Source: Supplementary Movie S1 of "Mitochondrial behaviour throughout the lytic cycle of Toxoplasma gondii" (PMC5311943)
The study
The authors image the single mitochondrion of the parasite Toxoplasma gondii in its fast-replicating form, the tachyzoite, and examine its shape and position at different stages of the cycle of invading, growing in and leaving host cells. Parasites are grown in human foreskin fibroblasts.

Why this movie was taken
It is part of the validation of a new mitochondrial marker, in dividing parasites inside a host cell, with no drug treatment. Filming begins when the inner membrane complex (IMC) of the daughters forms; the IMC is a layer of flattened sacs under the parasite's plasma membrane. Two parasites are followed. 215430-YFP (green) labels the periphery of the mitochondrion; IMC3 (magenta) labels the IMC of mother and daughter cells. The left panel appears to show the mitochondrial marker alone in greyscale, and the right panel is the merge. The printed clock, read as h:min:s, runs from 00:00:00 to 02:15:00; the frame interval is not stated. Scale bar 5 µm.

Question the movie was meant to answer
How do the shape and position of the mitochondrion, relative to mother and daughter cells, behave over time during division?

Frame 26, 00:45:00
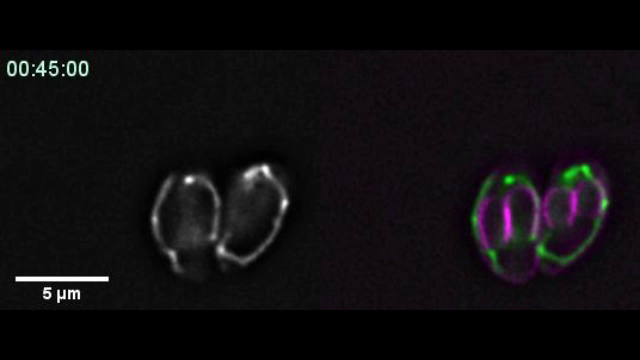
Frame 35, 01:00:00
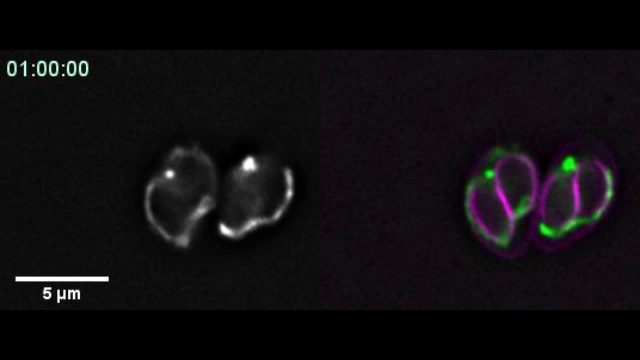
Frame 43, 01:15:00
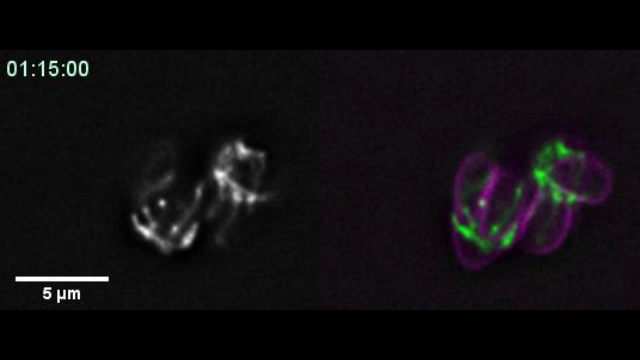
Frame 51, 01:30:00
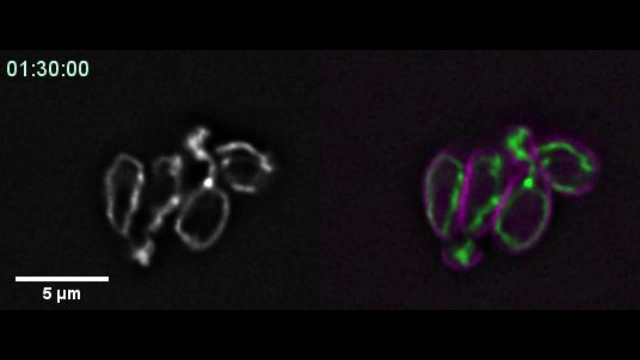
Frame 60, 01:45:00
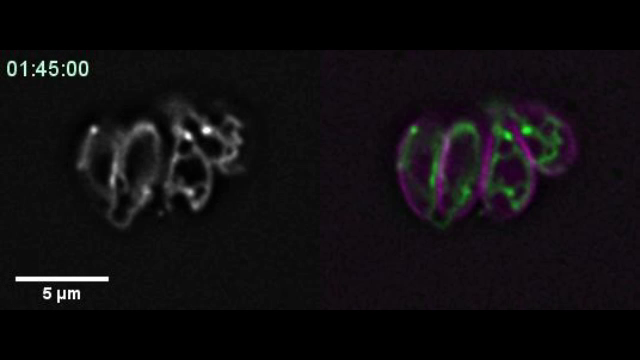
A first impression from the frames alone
Late, abrupt mitochondrial entry coincides with loss of maternal IMC3 from around the daughters. Frames: at 01:00 the mitochondrion is still almost all outside the buds and a maternal IMC3 outline encloses each pair. At 01:15 maternal IMC3 remains only at the base, the peripheral tubule has become a branched basal network, and thin arms overlie the daughters. At 01:30 all four daughters hold tubules. Known: late mitochondrial entry is already described, and LMF1/IMC10 tether the organelle to the pellicle. Inference: dismantling of the maternal IMC could release the tether, so the organelle collapses basally and is recaptured by the daughter IMC. Entry would then be a transfer of tethering as well as motor-driven pulling. The coincidence in both mothers supports a shared cue but cannot show cause at 15-minute sampling.

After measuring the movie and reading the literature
Mitochondria enter daughter parasites as they emerge
In two dividing Toxoplasma parasites the single mitochondrion stays mostly outside the growing daughters and moves in within about half an hour of their emergence from the mother's inner coat, a known sequence whose cause this movie cannot show.

The test that would decide cause cannot be run on this movie: it has one image every 15 minutes, apparently single sections, and no tether or motor label. What follows separates what is seen from what is inferred.

A Toxoplasma tachyzoite has one mitochondrion and builds two daughters inside itself. The first reader saw the organelle enter the daughters as the mother's inner membrane complex disappeared around them, and proposed that this loss releases a tether so the daughters can capture it.

Seen. The file has ten distinct images; three matter. At 01:00 a separate maternal IMC3 ridge is measurable around parts of both daughter pairs, though not along the left side. By 01:15 exposed daughter surfaces show one ridge in 2 of 2 mothers, with maternal IMC3 persisting basally. By 01:30 it is reduced to basal caps filled with mitochondrion, and 4 of 4 daughters hold tubules. Mitochondrial signal well inside daughters goes 3.0, 7.0, 11.2, 20.3% in the left mother and 2.0, 3.7, 1.8, 12.5% in the right, from 00:45 to 01:30. So uncovering and added entry share a 15-minute interval in 1 of 2 mothers; the right lags, perhaps partly because it tilts. The left rise before uncovering may be haze or early entry. In Movie S5, 1 of 1 untreated division shows both changes within 30 minutes.

Untested: cause. I looked for detachment before uncovering. Single profiles hint at it, but radial medians barely change on the right (0.46 against 0.35-0.43 µm) and not on the left. This fails to show earlier release and leaves the reader's order open.

Known. The source paper prints these frames as Fig. S1a and states that the mitochondrion is excluded until late cytokinesis. The nearest paper, a 2021 review, calls entry late and very fast and places it in the same stage as parental complex degradation. Maternal complex remains in the residual body at emergence and is then recycled. Entry along the daughter pellicle with LMF1-IMC10 contacts is published. Parasites lacking Myosin A commonly start entry only after emerging, so uncovering alone does not bring the organelle in promptly.

My reading (inference, about 80%, mostly from the literature) is that daughter maturation drives entry and emergence in parallel. A permissive role for maternal tether loss, about 8%, is the only part left as new. It needs 3D imaging every 30-60 seconds with tagged LMF1 or IMC10.

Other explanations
1. Reader's model: maternal IMC loss releases the tether, the organelle collapses basally, daughters recapture it. For: basal network and uncovering first appear together at 01:15 in 2 of 2 mothers; the largest increase follows uncovering. Against: the right pair is uncovered at 01:15 with no added entry (1.8%, against 3.7% at 01:00), so uncovering is not at once sufficient, though a lag is allowed; MyoA-KO entry after emergence; that paper shows pellicle detachment at 50 min, well before two mitochondria at 120 min. Direct test of prior detachment: inconclusive. Single profiles at 01:00 put the right basal tubule 6-7.5 px (0.3-0.4 µm) inside maternal IMC3, but the radial median is 0.46 µm (IQR 0.37-0.77) against 0.35-0.43 earlier, and the left median does not rise (0.31 at 01:00, 0.34 at 00:45). This tells against clear earlier release and is compatible with the reader. Interphase tubules also leave the IMC, and over 40% of intracellular EM sections show the mitochondrion more than 50 nm away (Fig. 6c). As main cause about 10%; the daughter-capture half is likely and published.
2. Mechanical exposure: emergence moves the unentered organelle and maternal remnant to the base. Compatible with the main account; about 25% as a contributor.
3. Focus or tilt: the right pair rotates by 01:15, so its low share there may be partly a section effect; then the lag in 1 of 2 mothers would be false. About 30% for that lag; about 5% for the whole sequence, since 4 of 4 daughters hold tubules at 01:30.

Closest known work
Nearest: PMC8406264 (opened by passages), review: mitochondrion excluded until very late, entry then very fast; stage 5 lists mitochondrial extensions entering the daughters together with degradation of parental IMC, stage 6 emergence. Same coincidence. Left as new: only the untested idea that maternal IMC loss is the trigger.
PMC9845740 (opened): branches enter late along the daughter pellicle as the basal complex tightens; LMF1-IMC10 proximity during inheritance. Same daughter-side tether; no maternal trigger proposed in the passages read.
PMC11486366 (opened): MyoA gathers around the branching mitochondrion late; pellicle detachment precedes division; MyoA-KO entry often follows emergence. Nearest test separating emergence from entry.
PMC4134349 (opened): maternal IMC (GAP40) is in the residual body at emergence, then recycled into daughters.
PMC6448817 (opened): mitochondria migrate in when daughters are almost formed and start emerging. PMC7018656 (opened): not incorporated until daughters have almost completely emerged; LMF1 loss gives segregation defects.
Nishi et al. 2008, the original description, was not found in the search and not opened; known here only through papers citing it.

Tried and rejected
First radial measurement was contaminated on the right by the image border; rerun without it. Left-parasite radial values at 00:30 and 01:15 (1.43 and 1.06 µm) come from internal or basal tubules and are not used as detachment evidence. Radial distances did not establish earlier release. First daughter polygons lacked the 01:30 positive control; replaced by a check and tested with jitter and three erosions. IMC3 gaps beneath bright YFP rejected as codec artefacts. S6 not used as a test of order because its daughters are open sheets. My earlier wording that both mothers coincide was narrowed after the per-mother count.

